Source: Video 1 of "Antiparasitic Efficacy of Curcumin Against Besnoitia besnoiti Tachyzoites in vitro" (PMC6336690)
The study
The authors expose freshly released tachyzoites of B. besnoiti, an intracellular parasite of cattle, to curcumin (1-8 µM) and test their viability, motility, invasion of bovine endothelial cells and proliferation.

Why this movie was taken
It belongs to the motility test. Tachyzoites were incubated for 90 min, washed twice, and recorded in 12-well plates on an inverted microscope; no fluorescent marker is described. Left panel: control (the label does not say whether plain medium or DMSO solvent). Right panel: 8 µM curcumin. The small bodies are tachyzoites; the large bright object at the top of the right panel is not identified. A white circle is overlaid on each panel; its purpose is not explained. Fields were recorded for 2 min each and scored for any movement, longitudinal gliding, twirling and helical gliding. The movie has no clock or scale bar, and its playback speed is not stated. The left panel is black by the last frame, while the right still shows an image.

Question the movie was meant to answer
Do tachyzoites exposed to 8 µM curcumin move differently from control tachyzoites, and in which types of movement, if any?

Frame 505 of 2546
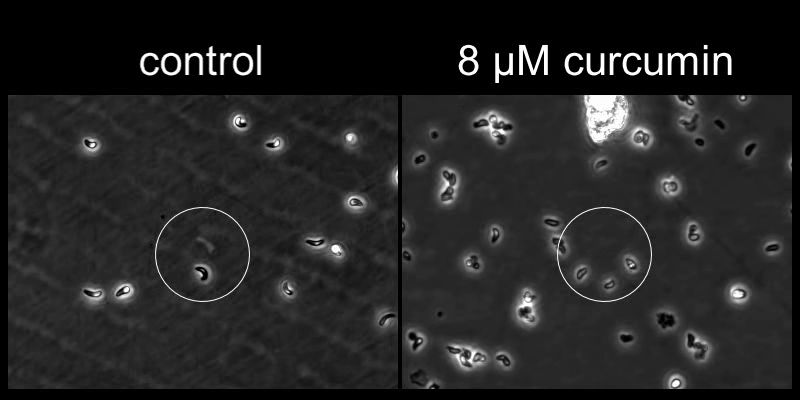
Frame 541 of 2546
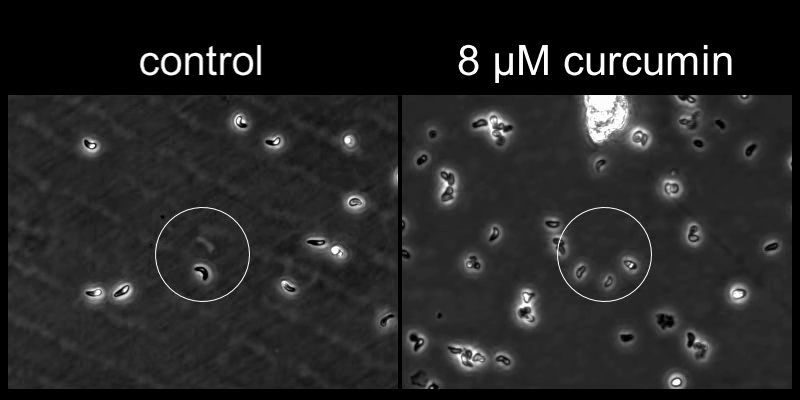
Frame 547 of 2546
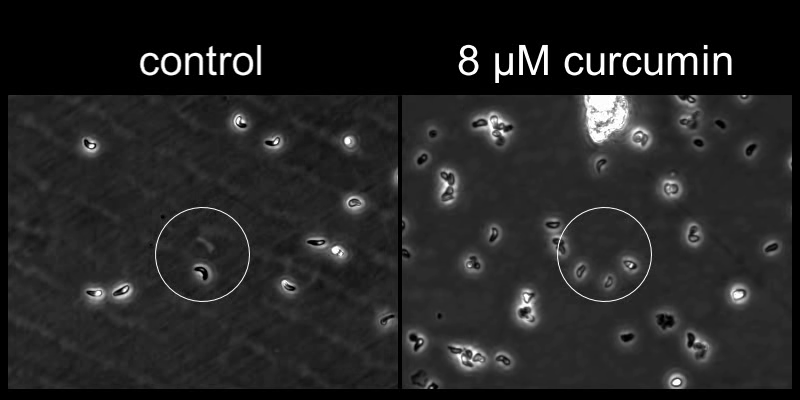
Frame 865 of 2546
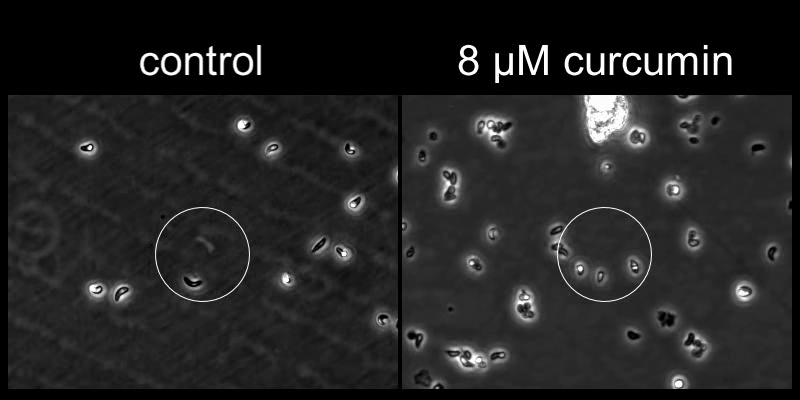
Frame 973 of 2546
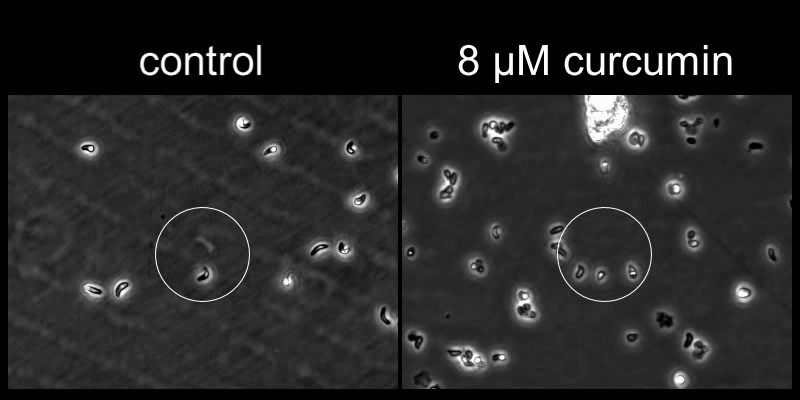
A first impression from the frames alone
The gliding control cell appears to complete one closed counterclockwise orbit, continuing through the supposed switch of gait. Seen: from about 505 the body passes along the top of a small loop, down its far side (655-800), back along the bottom (865-945) and up again (973-1018). By 973 it lies close to its position at 505. The half-roll and lift between 873 and 973 happen on this same loop. The notes treat circular and helical movement as separate episodes, but the path looks like one loop about two body lengths long. Established: Toxoplasma circular gliding is counterclockwise, with fixed handedness. Inference: the roll may have been superimposed on one continuous orbit, or the cell may circle a local adhesion point. The same handedness in Besnoitia would fit a conserved chiral motor or cytoskeleton, but this is one cell and mirror inversion of the image is unchecked.

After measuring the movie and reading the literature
Cattle parasite circles one way, then flips over
One untreated Besnoitia parasite turned counterclockwise through about a full circle, then rolled over, lifted one end and flipped back, as already described for its relative Toxoplasma, so the apparent closed loop joins two different movements.

Three tests the claim needs could not be run: tracking at full frame rate, checking camera orientation, and counting turning direction in many untreated cells. Only 1 of 20 tracked cells (10 control, 10 curcumin) made a sustained flat turn, so nothing here describes Besnoitia in general.

Toxoplasma glides in stereotyped ways. It lies on its side and circles counterclockwise, or moves helically: a clockwise arc with a half roll, then an apical lift and a flip onto the left side (PMC3906025). The first reader proposed that one untreated Besnoitia cell made a single closed counterclockwise orbit at frames 505-1018, straight through its change of gait.

The turning is real. Between 241 and 871 the heading rotated about 380 degrees counterclockwise with 18 degrees of backward steps; image registration gave 360. Heading noise was 4.4 degrees and a fixed speck moved about 0.1 pixel.

The boundaries and continuity are not as described. The turn began near 241. At 281-541 the cell curled almost on the spot. At 541-871 it glided around about half a circle, radius 8 pixels for a 20-pixel body, with neither end nor the centroid pinned. Then, at 886-911, the crescent changed sides; at 901-961 the heading ran clockwise by 54-66 degrees; the tip went bright at 946-966; by 971-981 the concavity was back on the left. The centroid did return to within 2-5 pixels, but by a roll and flip. That is the finding's own refuting condition: different arcs that happen to close.

As a further check I compared four such cycles in the same cell. In 4 of 4 the heading turned clockwise before the bright-tip phase, by 24-71 degrees, while the same measure gave +201 for the circling phase. Windows were chosen by eye, displacements were under 9 pixels, and the landing side is clear in only 3 of 4.

The best explanation is circular gliding followed by helical cycles, as published for Toxoplasma. Gait switching within one cell is also published (PMC11631758). That a bright tip is raised, that the leading end is apical, and that a chiral motor is responsible are inferences.

The source paper counts helical gliding, twirling and gliding (Figure 1). Figure 2 and Image_1 do not show motility. I found no turning direction in its text or elsewhere for Besnoitia. What remains is a clear single-cell example in another species, expected from a close relative. To test it, film many untreated cells with a known image orientation, and count flat circling and helical arcs separately.

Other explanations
1. One uninterrupted orbit with a roll superimposed (the first reader's main reading), about 7%. For: centroid returns to within 2-5 px. Against: heading and path bend clockwise before the tip lifts, then reorient abruptly.
2. Local adhesion point, about 15% as a contributor to the stalled phase (not exclusive of the main explanation). For: centroid spread 1.6 px at 281-541 while the body curls. Against for 541-871: lead, tail and centroid all travel (net 22.8, 28.3 and 15.2 px), so no end or centre is pinned. A fixed point elsewhere, such as the centre of the arc, was not tested.
3. Passive rotation, about 3%. For: other cells wobble both ways. Against: SD of their net turn is 20-61 deg in 17 of 19 cells, and none reaches 360.
4. Drift or tracking error, under 1% for 241-871: fixed speck, two methods agree.
5. Mirror-inverted image: cannot be excluded, and would reverse absolute handedness. The opposite signs of circling and helical arcs in this cell would survive it.

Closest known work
Nearest, PMC3906025 (opened, passages): Toxoplasma on 2D surfaces; clockwise twirling, counterclockwise circular gliding, helical gliding by clockwise arc, 180 deg roll, apical lift and flip. Same signs and sub-steps. What is left as new: the same on-screen pattern in one Besnoitia cell.
PMC11631758 (opened, passages): a single Toxoplasma cell switches between back-and-forth, helical and twirling gliding, so gait switching is known too.
PMC5242020 (opened, passages): circular and helical gliding tracked in Toxoplasma mutants.
PMC13215729 (opened, no match for gliding terms) and PMC6540735 (opened, no relevant match): Besnoitia, no turning direction found.
PMC6829937 and PMC4772326: Besnoitia lytic cycle, not opened.

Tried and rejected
Handedness count in other cells: it came out uninformative. Of 19 others none circles flat; they pivot or stand upright, with net turns in both directions. The measure recovers the visible turn of the circled cell (+360). The -214 deg in the curcumin circle is a neighbour pivoting beside the tracked cell; +210 deg in a control cell is an upright, twirling-like cell. Pole tracking after about 1050 was rejected because poles swap in the foreshortened body. After 1501 the cell mostly pivots with one bright end and gives no second circling bout in the sampled frames. Full-rate tracking, camera orientation and speed in micrometres could not be obtained.

